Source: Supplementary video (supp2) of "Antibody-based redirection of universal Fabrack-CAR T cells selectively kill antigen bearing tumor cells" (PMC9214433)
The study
The authors engineer human T cells with a CAR that carries a small peptide, the meditope, instead of a tumour-binding domain. The peptide binds antibodies engineered with a matching site (memAbs), so the added antibody is meant to set the target.

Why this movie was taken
It belongs to a live-imaging test on a mixed tumour culture. Equal numbers of two MDA-MB-468 human breast cancer lines were plated: one given HER2 and GFP (green), the other CD33 and DsRed (red). Fabrack T cells were added; no fluorescent label is described for them. The five conditions were no antibody, trastuzumab (which cannot bind the CAR), HER2 memAb, CD33 memAb, or both memAbs. The file is not labelled; from file order it is probably the no-antibody control, but this is unsure. Single panel, widefield microscope, one image every 10 min for 24 h (145 frames). No scale given.

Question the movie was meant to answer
In this condition, what happens to the green and the red tumour cells over 24 h with Fabrack T cells present?

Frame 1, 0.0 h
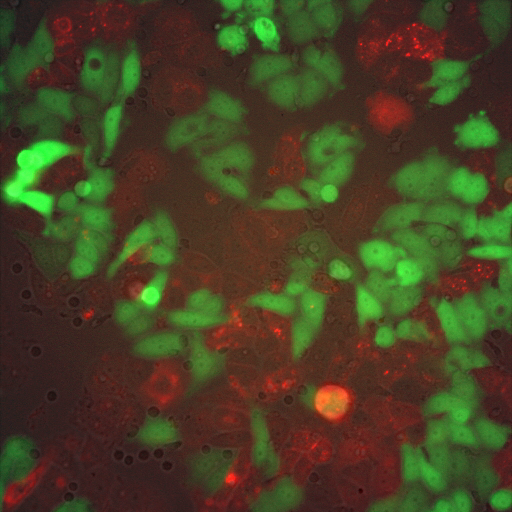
Two lines of the same breast cancer share this culture: HER2 cells that make GFP and CD33 cells that make DsRed. The third player is the Fabrack T cell, whose CAR displays a meditope peptide and has no tumour-binding domain of its own. A memAb bound to HER2 or CD33 should bridge the two cells, cluster the CAR and trigger the T cell. In other CAR-T systems this leads to perforin and granzyme release and death of the target. The movie tests which line, if either, is killed; if this is the no-antibody control, the T cells should have no bridge and both lines should survive.

At the start, most tumour cells are attached and spread in epithelial islands with gaps between them. GFP fills cytoplasm and nucleus, so their membranes are largely intact. DsRed is dimmer and often punctate, probably from aggregation or lysosomal build-up, so DsRed cells will be harder to score. A few GFP cells are already rounded or blebbed, a baseline of mitosis, loose attachment or death. The small, round unlabelled bodies, mostly in the gaps, are probably T cells; few touch tumour cells and no large clusters have formed, though one frame cannot show whether they are engaged.

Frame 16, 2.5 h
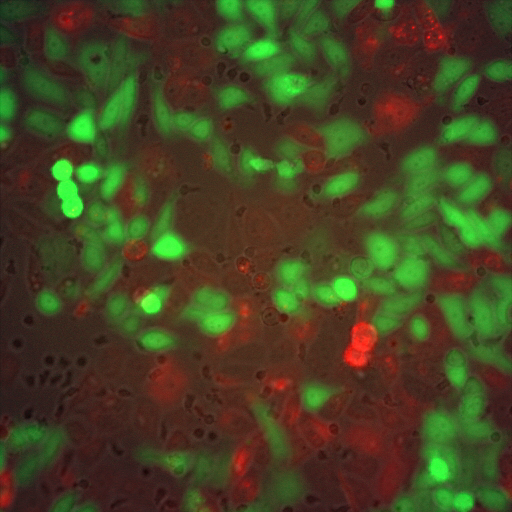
The T cells have gone from settled to searching. Many of the small, presumed T cells are now elongated or tailed, the shape of crawling lymphocytes, and more have settled into view among the tumour cells. A loose group sits in a cell-poor gap, with no obvious massing on either line. Motility alone does not show CAR triggering, since T cells also crawl without antigen.

The tumour cells are motile too: GFP islands loosen, and one very bright GFP cell travels several cell lengths while keeping its GFP. A GFP cell blebbed at the start smoothed out, so that blebbing was not a sign of death there. Above the central gap, a GFP cell rounds by 1.2 h and at 2.5 h abruptly becomes two irregular, still bright bodies, from a blebbing division or early death.

Damage is scattered. A bright DsRed cell, already round at 0 h, blebbed by about 1.0 h and then became a lobed cluster, probably apoptosis, though an abnormal division is possible. One rounded GFP cell dims steadily, perhaps leaking GFP. Neither line is being cleared, which fits an unbridged CAR but is too early to exclude killing.

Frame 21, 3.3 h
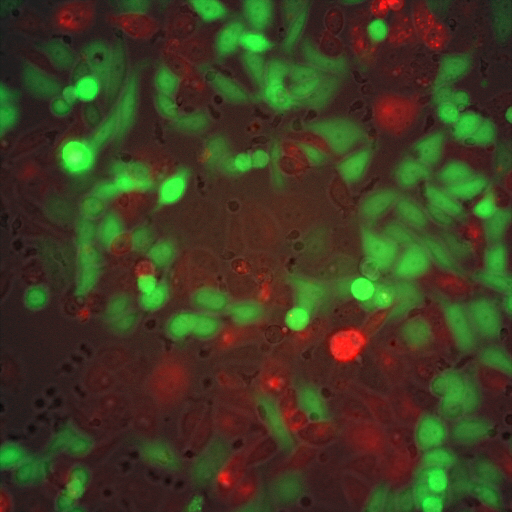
Tumour cells are rounding, reshaping and dividing, without a wave of killing. The GFP cell above the central gap that broke into two irregular bodies at 2.5 h is two smooth, equal spheres by 2.8 h with GFP retained, so it divided and its blebbing was that of cytokinesis. Near the bright GFP cells at the left, a dimmer GFP cell is round from 2.7 to 3.0 h, becomes lobed and leaves two smaller bodies by 3.3 h, probably another division. At the top right, a bright DsRed cell is round at 2.8 h and two bodies by 3.2 h, probably a division in the CD33 line.

The lobed DsRed cell draws back into one round, bright body. Dying cells usually fragment further, so I withdraw "probably apoptosis"; failed cytokinesis or bleb retraction could explain it. A row of three GFP lobes at the left merges into one large sphere by 3.2 h, about a third wider than single round GFP cells nearby. These lobes already overlapped and separated earlier, so loosely attached cells lying over each other explain this best.

A very bright GFP cell crawls on, its tail now trailing, so its cytoskeleton and membrane still work. The dim, rounded GFP cell stays dim, still the best candidate for membrane leakage. The presumed T cells keep changing shape without massing on either line, so there is still no sign of antigen-driven engagement.

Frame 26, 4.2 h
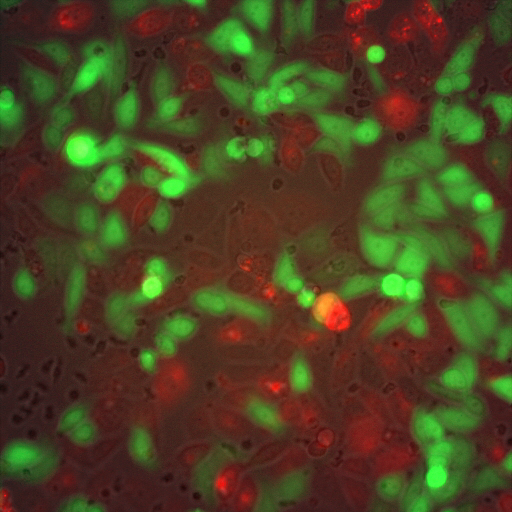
The HER2 line is still proliferating with T cells around it. Near the centre, a rounded GFP cell shows a straight pale band across its middle at 3.5 h, probably a metaphase plate, and by 3.8 h it has split into two small GFP bodies that move apart. A second GFP cell to its lower left rounds at 3.5 h, shows a similar band by 4.0 h and is replaced by smaller bodies at 4.2 h, probably another division. Both keep strong GFP, so rounding here reflects mitosis rather than lysis.

The large DsRed cell drifts toward the first pair, and at 4.2 h half of it carries both reporters. Widefield overlap with a GFP daughter is the simplest explanation; fusion or uptake would need the mixed signal to persist. The cell also looks two-lobed again, so renewed cleavage or blebbing is possible.

Presumed T cells still crawl and scatter through the lower-left gap, without clustering on either line. No selective killing is visible.

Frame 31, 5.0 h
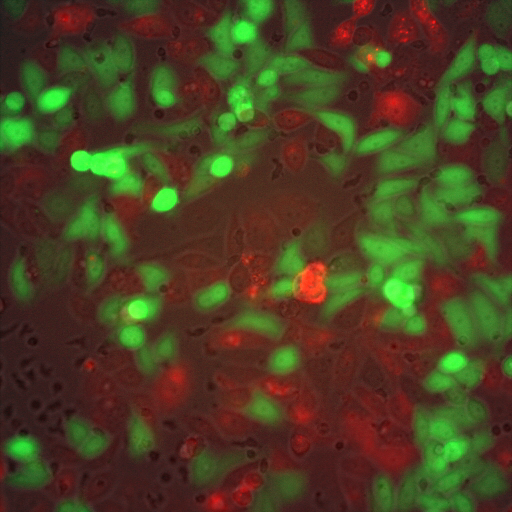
Both lines keep reshaping while the bulk of each survives. The large DsRed cell loses most of its mixed signal by 5.0 h, which supports overlap rather than fusion or uptake. It becomes knobbly, with several membrane lobes at 5.0 h but DsRed still retained; this renewed blebbing reopens death as a possibility, though no T cell group surrounds it.

The large GFP sphere on the left opens into two, then three bright lobes by 4.7 h, as loosely attached cells lying over each other would when they slide apart. Nearby, a GFP crescent and its round neighbour contract together, then part by 4.7 h as two compact, bright cells. They were already distinct at 4.2 h, so this need not be a division.

Near the bottom, two DsRed cells round up by 4.5 h; by 5.0 h one is lobed and the other smaller and irregular, from division or early death. The presumed T cells remain scattered, with no line-specific attack evident.

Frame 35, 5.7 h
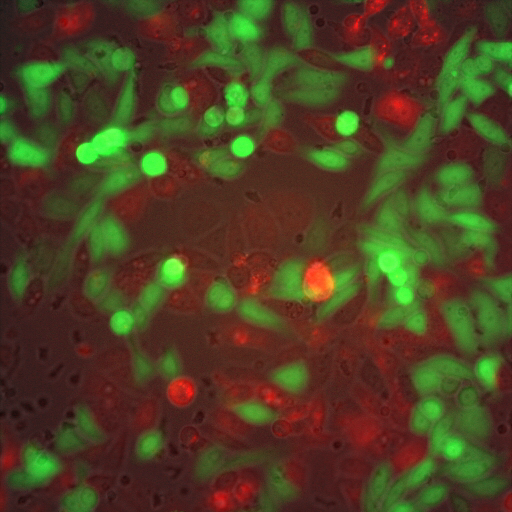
The tumour cells are still changing shape reversibly, with no sign of a targeted attack. Beside the central gap, a very bright GFP cell stretches into a spindle with a long trailing process, then between 5.5 and 5.7 h recoils toward that process and rounds up. Release of its front adhesions under actomyosin tension would explain so fast a recoil, and the retained GFP argues against lysis.

In the upper middle, a crescent-shaped GFP cell rounds by 5.3 h and stays round, probably entering mitosis. At lower left, a spindle-shaped DsRed cell becomes a sharp sphere at 5.7 h; mitosis or early death could do this.

The large DsRed cell loses its knobs by 5.3 h and keeps its reporter, so its renewed blebbing was again reversible, weakening the case for death. Its mixed signal returns as it lies against GFP cells, again fitting overlap. A small round DsRed cell near the bottom, with signal on only one side, is a better death candidate.

The presumed T cell group in the lower-left gap keeps its density, with several cells elongated, so it is neither dispersing nor gathering on either line.

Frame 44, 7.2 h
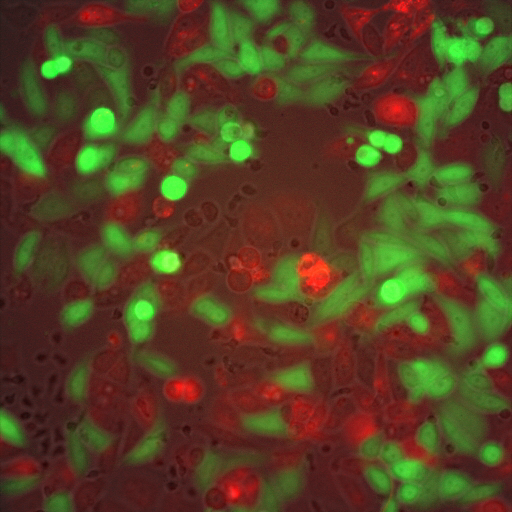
Both lines are now dividing among the T cells, with only scattered possible deaths. At upper left, a spread GFP cell shortens to a spindle, rounds by 6.2 h and is two touching bodies by 7.2 h, probably a mitosis of about an hour. The lower-left DsRed sphere shows a dark band across its middle by 6.5 h, probably its metaphase plate, cleaves at 6.8 h and is two equal lobes by 7.2 h, so its rounding was probably mitosis too. In the central gap, a faint, probably DsRed-line cell rounds by 6.7 h and becomes a pair by 7.2 h.

The rounded GFP cell right of the gap breaks into irregular lobes at 6.2 h, but by 6.5 h it is two smooth, equal, bright spheres with one small fragment beside them. A blebbing division that sheds a bleb fits this better than apoptosis. A GFP sphere near the lower-left group does the same, lobed at 6.2 h and two spheres by 6.5 h. The spindle-shaped GFP cell beside the first pair rounds by 6.8 h.

Beneath a bright GFP cell on the left, a DsRed cell rounds by 6.2 h, then shrinks to a small, uneven body, probably dying. The large DsRed cell is knobbly again. Presumed T cells still fill the lower-left gap; none mass on either line.

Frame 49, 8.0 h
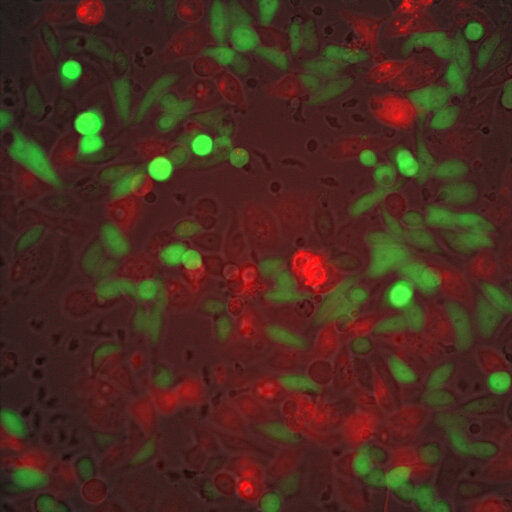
The lower-left DsRed cell has completed division: its two lobes part by about 7.3 h, then flatten into separate, spread daughters by 8.0 h, so its earlier rounding was mitosis. A DsRed spindle at the top left rounds by 7.7 h, probably entering mitosis, though early death remains possible. In the HER2 line, the GFP cell right of the gap that rounded by 6.8 h splits at 7.7 h into two smaller bodies beside the earlier pair, one with a dark vacuole; a mitosis of about an hour fits.

The upper-left GFP pair separates clearly at 7.5 h, then reads as nearly one body by 7.8 h. Loosely attached daughters lying over each other probably explain this better than refusion. Other bright GFP spheres shift position without losing GFP, so their membranes hold. The small DsRed cell I called probably dying stays round and slides against a GFP cell, weakening that reading. Left of the large knobbly DsRed cell, small DsRed bodies and fragments suggest a local death.

More presumed T cells now crawl, elongated, through the central gap without massing on either line. GFP dims and narrows abruptly field-wide at 8.0 h; focus or exposure probably explains this, rather than sudden killing of the HER2 line.

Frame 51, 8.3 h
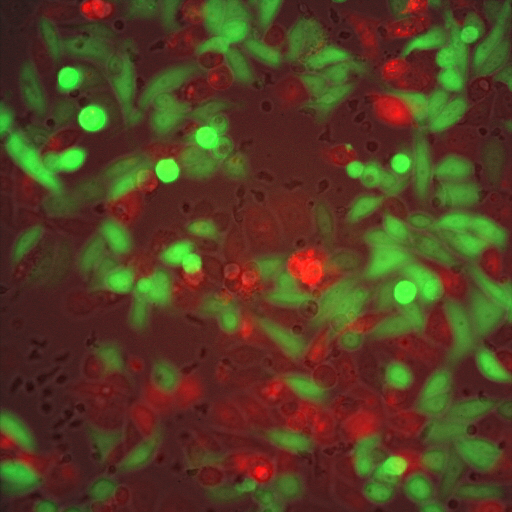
The HER2 line was not losing GFP: its signal returns across the field by 8.2 h with the same cells in place, supporting focus or exposure as the cause of the earlier dimming. Both lines remain largely intact.

At upper left, the stacked bright GFP cells separate: one stays a smooth sphere, while its partner moves away and elongates beside a dimmer GFP cell. Overlap of loosely attached cells, rather than refusion, now looks firmer. Near the right edge, a round GFP cell elongates again, so its rounding was reversible, while a GFP cell to its left shortens and rounds, perhaps entering mitosis.

Right of the central gap, the small GFP fragment left by the division at 6.2 h now lies inside the outline of a DsRed cell. That cell may have taken it up, though overlap is possible until the two move together.

In the CD33 line, the rounded DsRed cell at the top left becomes lobed by 8.3 h, probably dividing, though blebbing is possible. A DsRed spindle in the upper middle rounds by 8.2 h, from mitosis or early death. The large DsRed cell only rearranges its knobs. Elongated presumed T cells keep shifting within the lower-left gap, with no gathering on either line.

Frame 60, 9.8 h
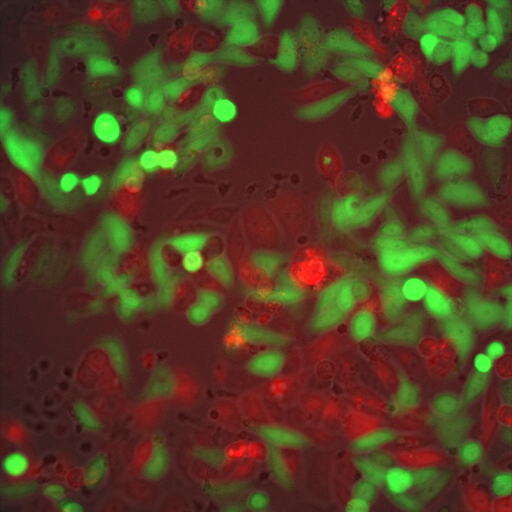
Both lines keep completing mitosis among the T cells, and death remains scattered. At left, a bright GFP sphere, round for about 3 h, becomes two bodies, briefly blebbed, by 8.7 h, then two smooth, equal daughters by 8.8 h. The GFP cell beside it, which was elongating at 8.3 h, rounds by 9.0 h and splits between 9.7 and 9.8 h. A GFP cell near the right edge rounds by 8.7 h and is a pair by 9.7 h. The last two took roughly an hour, so spindle assembly and cytokinesis are working. The upper-left GFP daughters from 7.2 h respread by about 8.8 h. The lobed DsRed cell at the top left is two round bodies by 8.5 h, so it was dividing.

The best new death candidate is in the CD33 line. A bright, spread DsRed cell at upper right contracts by 9.7 h, then abruptly becomes a string of lobes at 9.8 h, suggesting apoptotic blebbing, though a blebbing division is possible. Its mixed signal may be GFP-cell overlap.

The GFP fragment inside a DsRed cell right of the gap has travelled with that cell since 8.3 h, so it has probably been swallowed; in other tissues, epithelial cells can engulf dead-cell remains (PMC5712531). The GFP cells at the top right pull into a compact cluster but keep GFP. Presumed T cells still crawl through the central gap without massing on either line.

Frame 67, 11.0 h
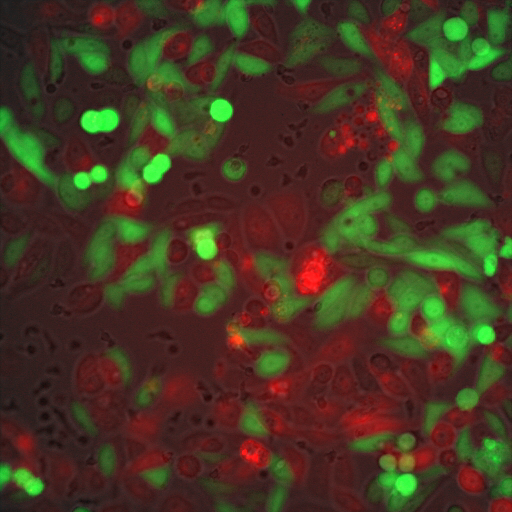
The clearest apoptosis so far belongs to the CD33 line. The DsRed cell at upper right, a string of lobes at 9.8 h, breaks apart by 10.3 h and has scattered into many separate round DsRed bodies by 10.8 to 11.0 h, so I drop blebbing division. Its mixed signal is lost from the main mass by 10.0 h, fitting GFP-cell overlap. Elongated presumed T cells crawl near the debris, but they were already in that gap and form no cluster; spontaneous death or an incidental T cell hit are both possible. GFP cells beside the debris begin to carry small DsRed spots by about 11.0 h, so they may be clearing it.

The bright upper-left GFP body opens by 11.0 h into two spheres, each as wide as a whole rounded GFP cell nearby, whereas the daughters formed at 9.8 h are only about two thirds as wide. This is probably two stacked cells sliding apart, not a division.

The HER2 line does still divide: a GFP cell near the right edge rounds by 10.2 h, then abruptly becomes two knobbly bodies at 11.0 h, probably a blebbing cytokinesis. The contracted top-right GFP cluster partly respreads, so that contraction was reversible. A patchy, knobbly GFP cell at lower right may be dying. Overall, both lines persist.

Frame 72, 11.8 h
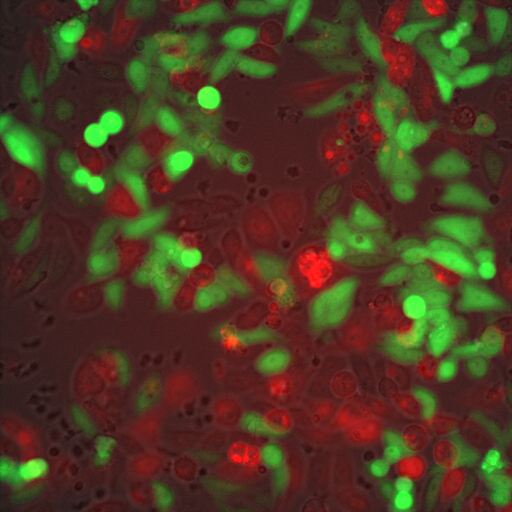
Both lines persist and the HER2 line keeps dividing, though a few HER2 cells look damaged. The smooth GFP sphere at the top right cleaves at 11.3 h and forms two bodies by 11.5 h, consistent with mitosis. At lower left, near the presumed T cells, a GFP spindle rounds by 11.2 h, shows a straight pale band across its middle at 11.5 h and turns lobed at 11.8 h. The band looks like a metaphase plate, so a blebbing cytokinesis is more likely than death. The two bright upper-left spheres rotate but stay round and attached, neither spreading nor dividing.

The patchy GFP cell at lower right gathers into a tight cluster of bright lobes, strengthening the case for apoptosis. Another GFP cell at upper left rounds and gains a frothy edge with dark granules beside it. Without visible T cell clusters on these cells, their damage cannot be attributed to CAR killing.

In the CD33 line, a small round DsRed cell slides clear of GFP cells, losing its mixed signal, then turns knobbly. The large DsRed cell smooths by 11.3 h and becomes lobed again, so its blebbing remains reversible. Scattered apoptotic DsRed bodies persist at upper right, and more DsRed spots now lie within the neighbouring GFP cells, which fits uptake, though spots lying above or below them would look similar.

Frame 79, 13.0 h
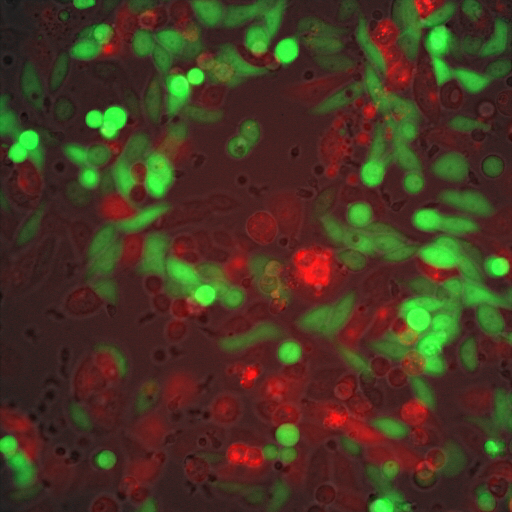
A wave of mitoses runs through the HER2 line, and the CD33 line divides beside it, so neither is losing its ability to proliferate. At the left edge, a spread, bright GFP cell rounds by 12.2 h and splits into two equal bodies by 12.8 h. One of the two bright upper-left spheres becomes two smaller bodies by 12.5 h. At the edge of the central gap, a GFP cell that has been round for about seven hours forms a pair by 12.7 to 12.8 h, so rounding can far outlast a normal mitosis and still end in division. The smaller GFP pair at left separates, and one daughter lengthens, starting to respread.

The lower-left GFP cell that turned lobed at 11.8 h is two small, smooth bodies at 12.0 h, so it divided; they then overlap and read as one by 13.0 h. In the CD33 line, a DsRed cell at left rounds at 12.0 h and is double by 12.2 h, and a DsRed sphere near the bottom right, round since 11.3 h, is two bodies by 12.2 h.

The lobed GFP cluster at lower right shrinks further, supporting apoptosis. Granular DsRed cells near the bottom may be stressed, but DsRed was granular in spread cells from the start, so this does not prove death. Presumed T cells remain dispersed, without clustering on either line.

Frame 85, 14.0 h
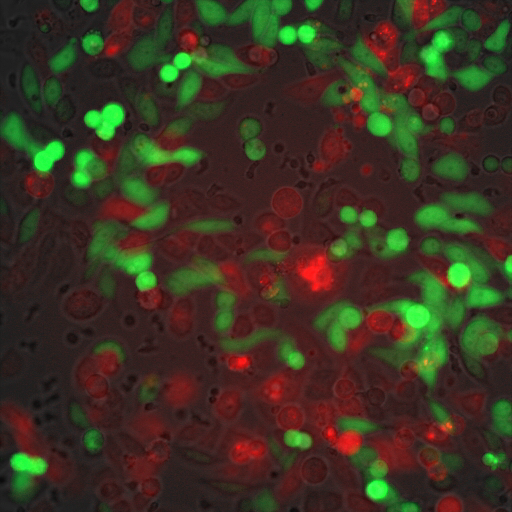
Both lines keep dividing with T cells present, so this culture still looks like growth with scattered loss. The bright GFP sphere at the top is whole at 13.5 h and two equal bodies by 13.8 h. Another, right of the central gap, turns knobbly at 13.7 h and is a pair by 13.8 h; such brief blebbing during a fast split suggests cortical contraction at cytokinesis, not apoptosis. Two lower-middle spheres also split at 13.3 to 13.5 h. GFP now covers about a quarter of the field, against about a third at 10 h. Rounding and stacking of HER2 cells probably explains much of this, since no wave of fragmentation is visible.

At left, a bright GFP cell wedged against DsRed cells loses its lower anchorage between 13.7 and 13.8 h, recoils and extends sideways with its GFP retained, as a migrating cell would. A DsRed cell near the left edge rounds sharply by 13.7 h, and another near the bottom right by 13.5 h, probably entering mitosis.

The small round GFP body at lower left becomes dimmer and uneven, so a daughter cell may be dying there, and an upper-left GFP cell has a beaded edge. The lower-right lobed GFP remnant persists. Presumed T cells remain scattered, without massing on either line.

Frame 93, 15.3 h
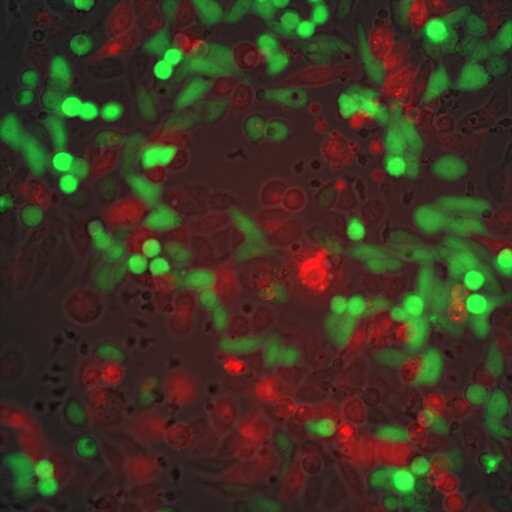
Both lines are still completing mitosis, so the T cells present are neither arresting nor clearing either population. The DsRed cell at the left edge splits by 14.5 h into two daughters that begin to flatten by 15.3 h, confirming that its rounding was mitotic entry. The large DsRed sphere in the central gap is a pair by 15.2 h. In the HER2 line, a cell at upper left is round by 14.5 h and two bodies by 15.2 h, and a bright sphere near the right edge divides between 14.7 and 14.8 h.

Losses remain local. At the far left edge, granular GFP signal at 14.8 h becomes a ragged, bright clump, possibly a dying cell, and the lower-right GFP remnant stays spiky and compact. Beside the old DsRed debris, a GFP cell is round at 15.2 h and abruptly lobed at 15.3 h, from blebbing cytokinesis or apoptosis. Presumed T cells persist in the lower-left gap without visible clusters on any of these cells.

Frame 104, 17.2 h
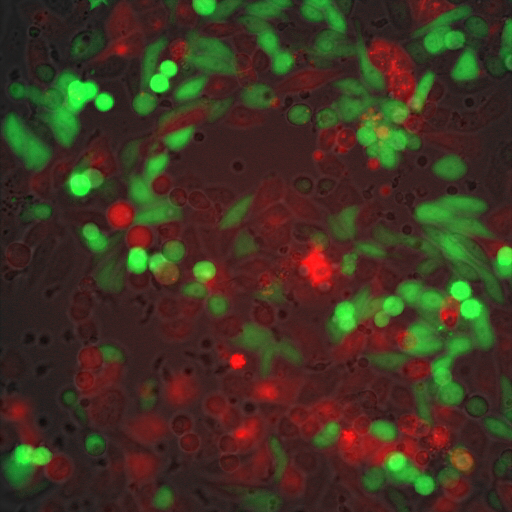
Both lines are still entering and completing mitosis, while one HER2 cell at the far left edge finishes dying. Its ragged GFP clump breaks into flecks by 15.7 h and leaves dark granules with little GFP, so its membranes have probably failed after fragmentation; no T cell cluster is visible there. The beaded upper-left GFP cell instead flattens and dims by 17.0 h, with dark vacuoles but no fragmentation, so its beading was not terminal.

In the HER2 line, the cell beside the old DsRed debris that was lobed at 15.3 h is two smooth spheres by 15.7 h, so it divided. A right-hand GFP cell rounds by 16.0 h, is two bodies by 16.3 h and has daughters spreading by 17.2 h. A dim GFP spindle at upper left rounds by 16.5 h, probably entering mitosis. In the CD33 line, a large, faint DsRed sphere left of centre splits by 16.0 h, and two adjacent DsRed cells round between 16.8 and 17.2 h, probably for division.

Around the DsRed debris, spread GFP cells then contract into a rosette with GFP retained and several DsRed bodies among or inside them. Loosened attachment is likely; early death remains possible. Presumed T cells remain scattered, without massing on either line.

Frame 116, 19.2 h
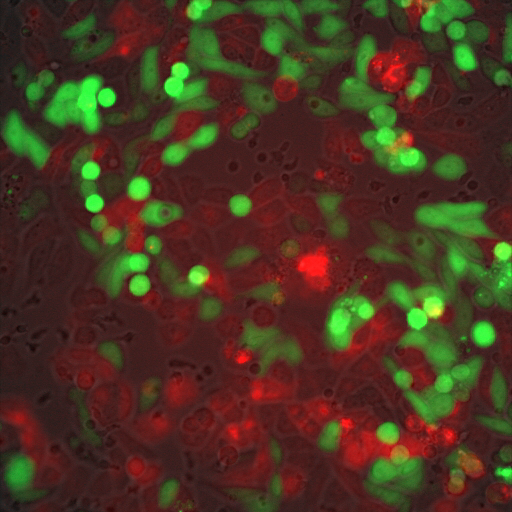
Both lines keep completing mitosis, while a few HER2 cells break down locally. Of the two rounded DsRed cells at left, the upper one cleaves by 17.8 h and the lower one elongates at 17.8 h and is two bodies by 18.0 h, so both roundings were mitoses; their daughters flatten into the island from about 18.5 h. The dim, rounded upper-left GFP cell becomes two at 17.5 h, with thin, respreading daughters by 18.8 h. A GFP spindle beside the central gap rounds at 18.8 h, probably entering mitosis. The bright GFP pair at left repeatedly overlaps and separates, so it need not be dividing.

Beside the large DsRed cell, a small knobbly GFP body crumbles between 17.3 and 17.8 h and loses its signal, probably a death. Near the right edge, GFP becomes ragged at about 18.2 h and breaks into bright specks by 18.7 h, probably another fragmenting cell. A GFP cell right of the large DsRed cell turns vacuolated but keeps its reporter; stress or early death is possible. The bright lower-left spheres disappear without leaving fragments, so they probably detach and drift away rather than lyse.

Presumed T cells still crawl in the central gap, but none cluster on the damaged cells.

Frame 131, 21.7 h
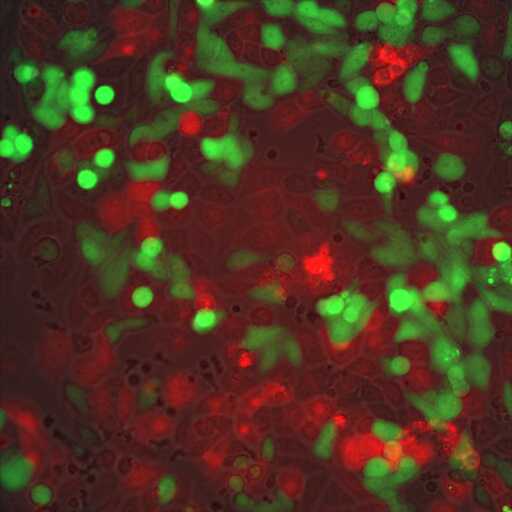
The HER2 line goes through another burst of mitoses late in the day, which is strong evidence against clearance by the T cells. At the left edge, two neighbouring GFP spindles divide in turn: one rounds by 19.7 h and splits by 20.0 h, the other rounds by 20.3 h, leaving four compact bodies by 20.8 h. The GFP cell in the central gap splits by 19.7 h, confirming mitotic entry, and its daughters then flatten and dim. A left-hand GFP cell containing a dark vacuole rounds by 20.7 h and still divides by 21.0 h, so a vacuole alone does not mean death.

In the CD33 line, a lower-centre DsRed cell rounds by 20.0 h and lengthens by 20.8 h, probably dividing; another, at upper left, rounds by 21.3 h.

A faint, rimmed sphere in the left gap could be swelling or mitotic. Presumed T cells have thinned in the lower-left gap, where roughly half as many dark, compact bodies remain as around 15 to 17 h. Some may have crawled away, detached or died. Those left do not visibly mass on either line.

